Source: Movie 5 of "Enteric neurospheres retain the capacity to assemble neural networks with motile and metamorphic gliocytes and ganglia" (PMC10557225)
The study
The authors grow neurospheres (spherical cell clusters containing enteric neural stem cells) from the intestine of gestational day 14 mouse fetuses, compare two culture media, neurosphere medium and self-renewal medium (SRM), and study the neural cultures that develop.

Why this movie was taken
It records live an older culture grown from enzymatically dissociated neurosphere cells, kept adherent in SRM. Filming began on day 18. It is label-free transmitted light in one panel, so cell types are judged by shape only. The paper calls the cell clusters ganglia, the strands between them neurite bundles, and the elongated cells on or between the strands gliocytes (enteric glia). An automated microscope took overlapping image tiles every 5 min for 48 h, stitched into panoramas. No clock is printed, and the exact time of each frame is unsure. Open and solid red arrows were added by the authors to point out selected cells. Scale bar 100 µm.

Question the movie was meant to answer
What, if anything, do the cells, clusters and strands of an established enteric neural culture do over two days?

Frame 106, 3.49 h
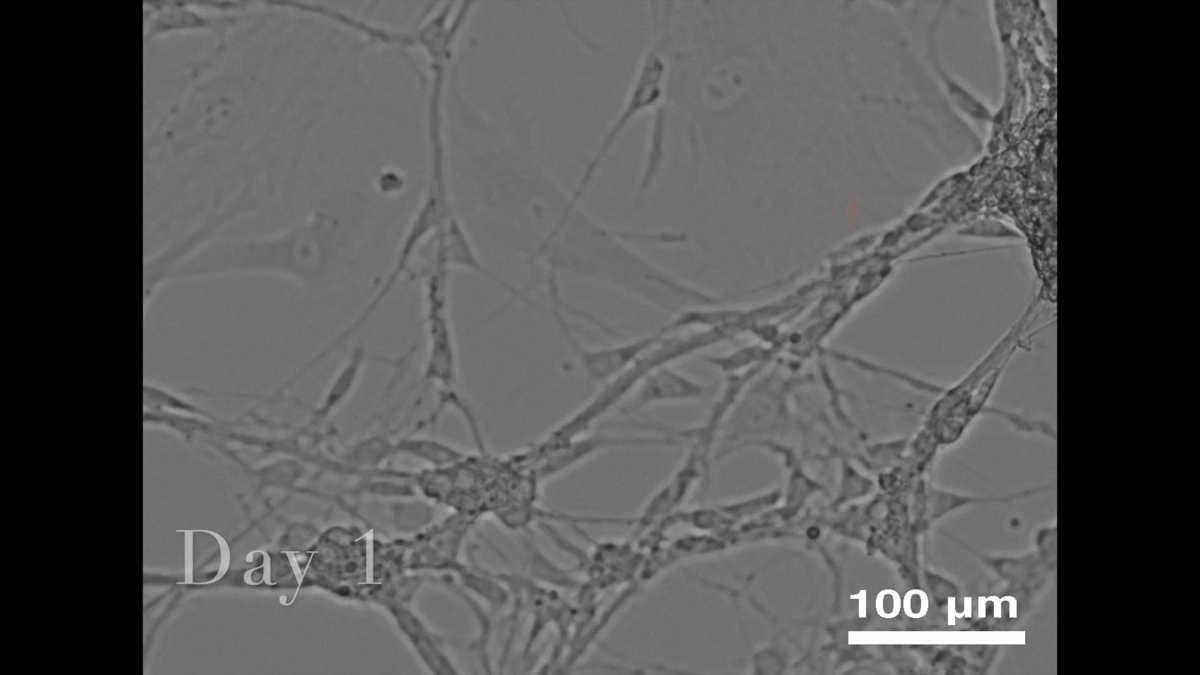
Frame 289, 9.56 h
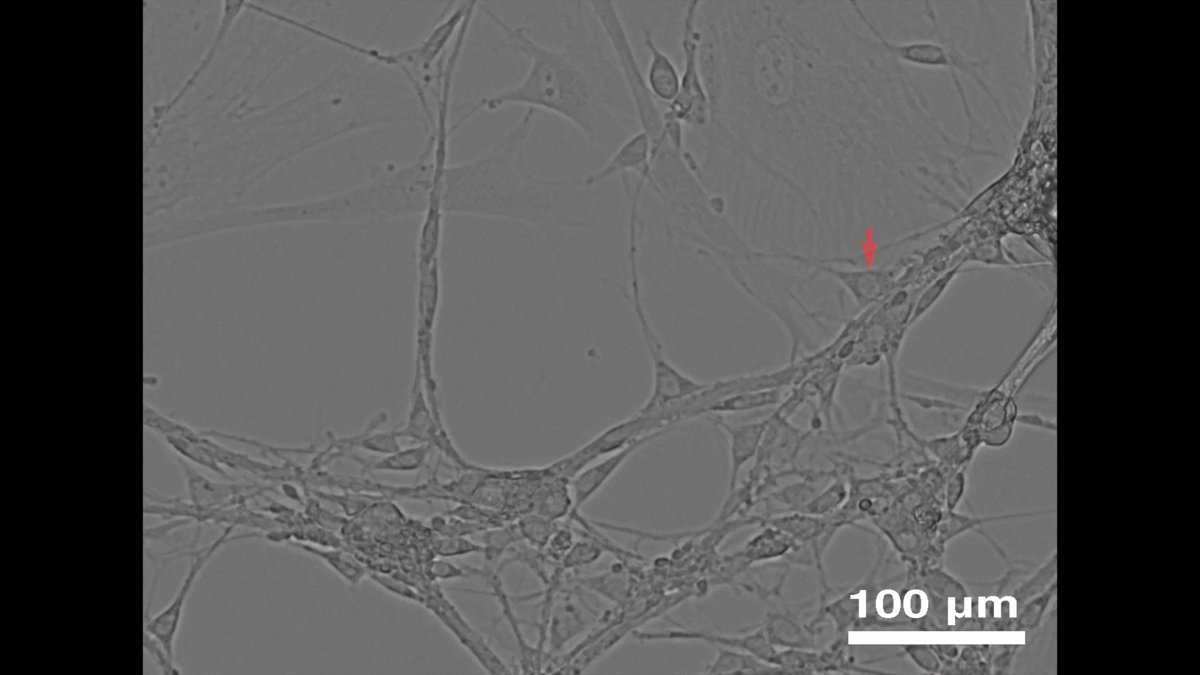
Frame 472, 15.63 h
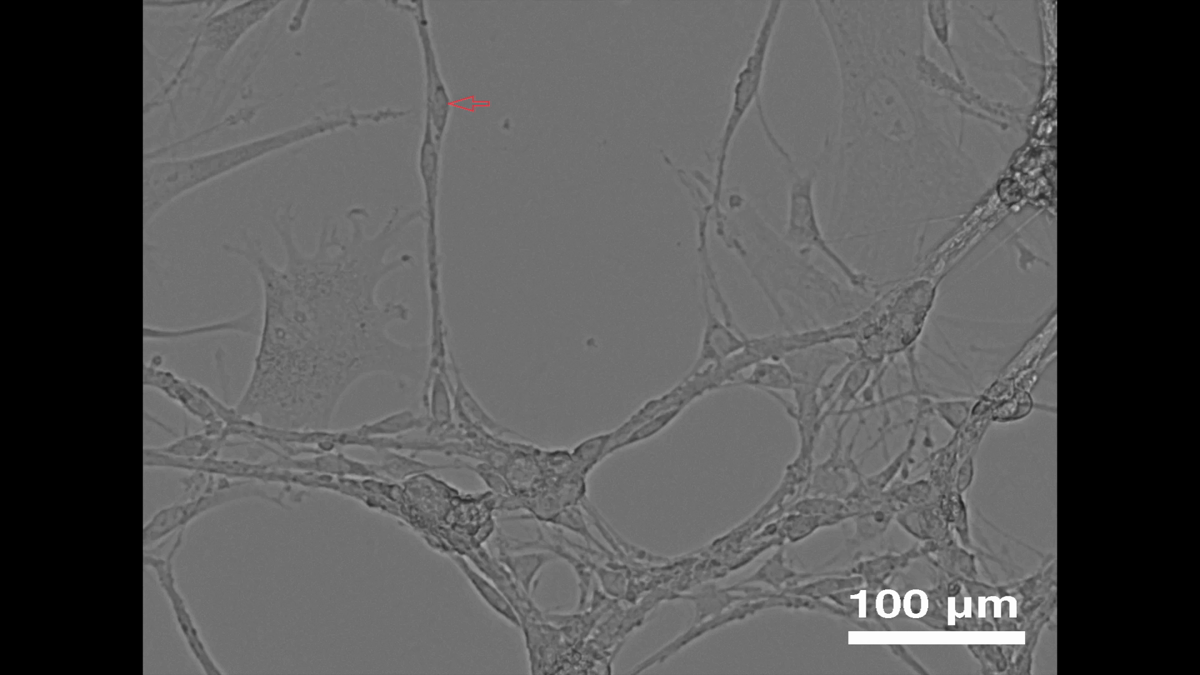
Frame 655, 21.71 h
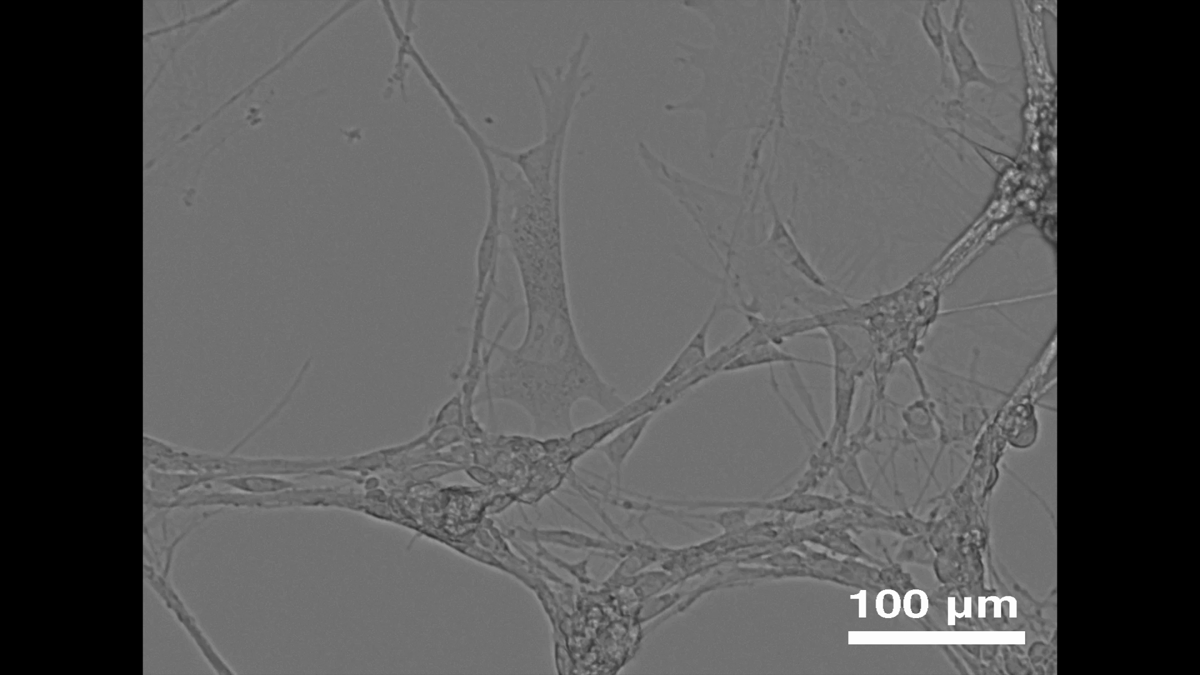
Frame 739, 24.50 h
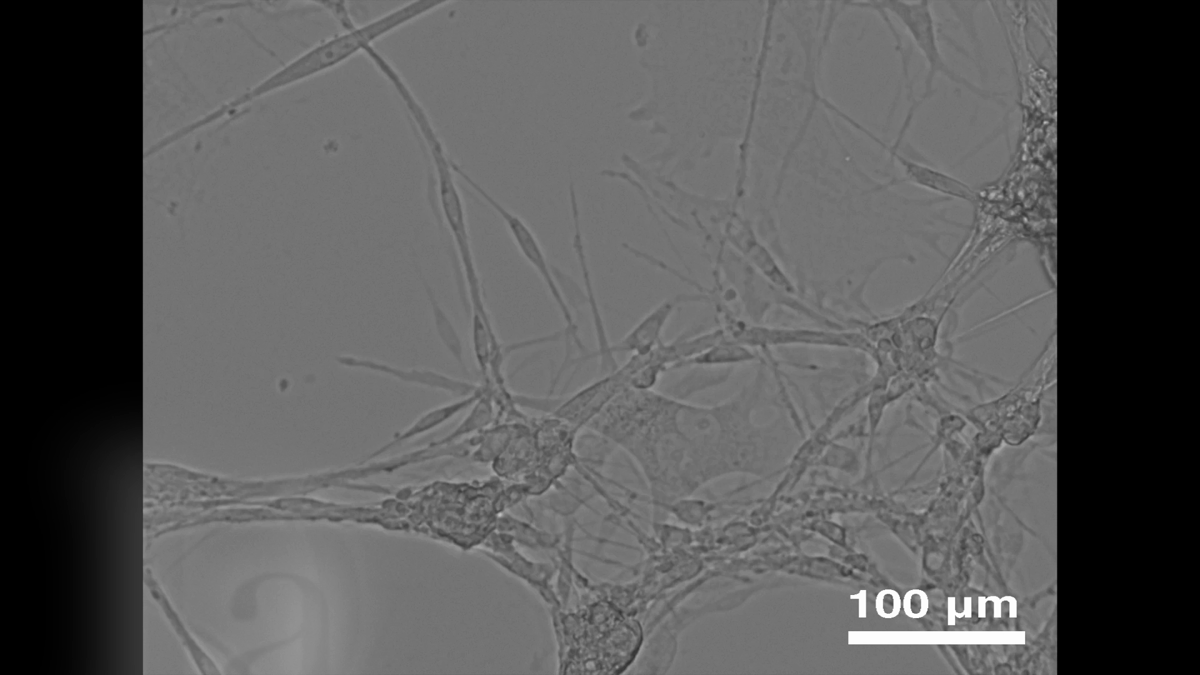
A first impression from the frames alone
Gliocytes repeatedly leave, ride and rejoin strands, usually while still tethered. Frames: an arrowed cell joins the tall strand, slides along it, and comes off near 20 h. A closely matching cell hangs in the gap on fine arms on Day 2 and merges with the strand again by about 39 h. The solid-arrow cell bulges off the thick bundle, hangs in the gap, then moves onto another strand. Inference: in an 18-day-old culture these cells are not permanently ensheathing. They exchange between strand-bound and free states, and the retained tether may guide their return. Identity across the Day 1/Day 2 dissolve is probable, not proven.

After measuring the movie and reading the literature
Support cells leave and rejoin nerve strands
In this two-day film of a gut nerve culture, three presumed glial cells that were followed stood off a nerve strand while holding on by thin arms, and two of them rejoined the same strand while the third moved to another.

Cell identity, individual identity across the cut, and cause could not be tested: nothing is labelled live, the film has a dissolve, and nothing was cut or removed. What follows is what can be seen in three followed cells in one field.

All 3 of 3 stood off a strand with an arm attached; 2 rejoined the same strand and 1 reached another. The open-arrow cell begins beside the tall strand, merges into it between about 3.8 and 5.3 h, rides for some 15 h and comes off near 20.5 h. It stands up to about 78 µm away and closes to 3 µm by 39 h. Other cells share the strand on Day 1, so mid-ride identity rests on the authors' arrows. At the dissolve the outgoing and incoming cells nearly coincide, with near-parallel tethers: the same cell is likely, not proven.

A second cell, on the left of the same strand, stands off on arms and is back by about 30 h without a cut, though the dissolve hides how it started. The solid-arrow cell emerges from the thick bundle and reaches another strand; it lies over a spread flat cell, not in an empty gap. A further soma bulges off and returns uncut within frames 361-448. Exchange between strand and field is confirmed, but no large on-off-on cycle was followed whole in one uncut shot.

A feature the reader did not mention accompanies one departure. A large binucleate flat cell crosses the strand; the strand shifts 44 µm and recoils 22 µm while a feature elsewhere stays put. The small cell comes away at the flat cell's edge. Against a simple pull, the strand stayed still during the first part of the crossing, one of two swept somata stayed on, and separation kept growing after the flat cell withdrew. Traction may have helped here; it is not a general cause, since no flat cell is visible beside the call-35 cell.

The return of the open-arrow cell looks like zippering, with the arm-strand angle closing. Such behaviour is known between axons (PMC5478281). Guidance by the tether is untested.

The core result is the authors' own: gliocytes 'crawling along or off neurites', the same cells arrowed, and no wrapping. Embryonic enteric crest cells were already seen detaching from neurites in gut (PMC4101823). Unreported in the text read are the return, the retained tether and the single flat-cell event. Glial identity leans on fixed GFAP/TUBB3 images (Fig. 5).

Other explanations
1. Different individuals before and after the cut (about 15% for the open-arrow cell). For: dissolve, 20-30 px strand offset, several somata on the strand. Against: near-coincidence of position and tether. The call-35 cell returns without a cut, though its on-strand start was not seen.
2. Passive removal by the flat cell (about 55% contributory in 1 of 3 departures). For: strand displaced and partly recoiling, soma lodged at the flat cell's edge. Against: strand still for the first part of the crossing, 1 of 2 swept somata stayed, separation continued afterwards, and no flat cell is visible beside the call-35 cell.
3. Neurons or mesenchymal cells instead of glia (about 25%). For: no label; the paper writes 'nerve cells, morphologically similar to gliocytes'. Against: slender shape, strand affinity, Fig. 5E.
4. Drift, focus or stitching artefact (<3%): movements are tens of µm, jitter 2-5 µm.
5. Ordinary crawling with no guiding role for the tether (about 55%): the movie cannot separate this.

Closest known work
Nearest: PMC10557225 (source, opened), same cells crawling along and off neurites; lacks return, tether and flat cell.
PMC4101823 (Young 2014, passages opened): in embryonic mouse gut, enteric crest cells use neurites as substrates, 'were observed to detach from neurites', migrate back along them, and leave one chain to join another. Same attach/detach exchange; differs in being embryonic precursors near the wavefront rather than an 18-day culture.
PMC5478281 (passages opened): adhesion and tension drive axon-axon zippering; same geometry, not glial arms.
PMC3241675 (passages opened): Schwann cells migrating along sympathetic axons; no off/on cycle in the passages seen.
PMC3445819 (word search only, no match): abstract reports Schwann cell migration along axons.
PMC3522601 (abstract only): isolated Schwann cells switch motile phenotype; no strands.
Left as new: return by the same tethered cell (2 cells) and one flat-cell crossing that displaces a strand.

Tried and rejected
Splice, duplicate and focus artefacts as the cause of movement. Whole-panel drift as the cause of the strand displacement. 'Strand moves with the flat cell's leading edge': narrowed, since the strand was still during the first part of the crossing. Strand tracking at y=120 jumped onto another structure at about frames 410-475 and was not used there. Flat-edge tracker fails after about frame 680. Flat cell as a general cause of departures. Movies 3 and 4 as repeats. 'Complete uncut cycle' for the call-35 cell: withdrawn, as its on-strand start is hidden by the dissolve.

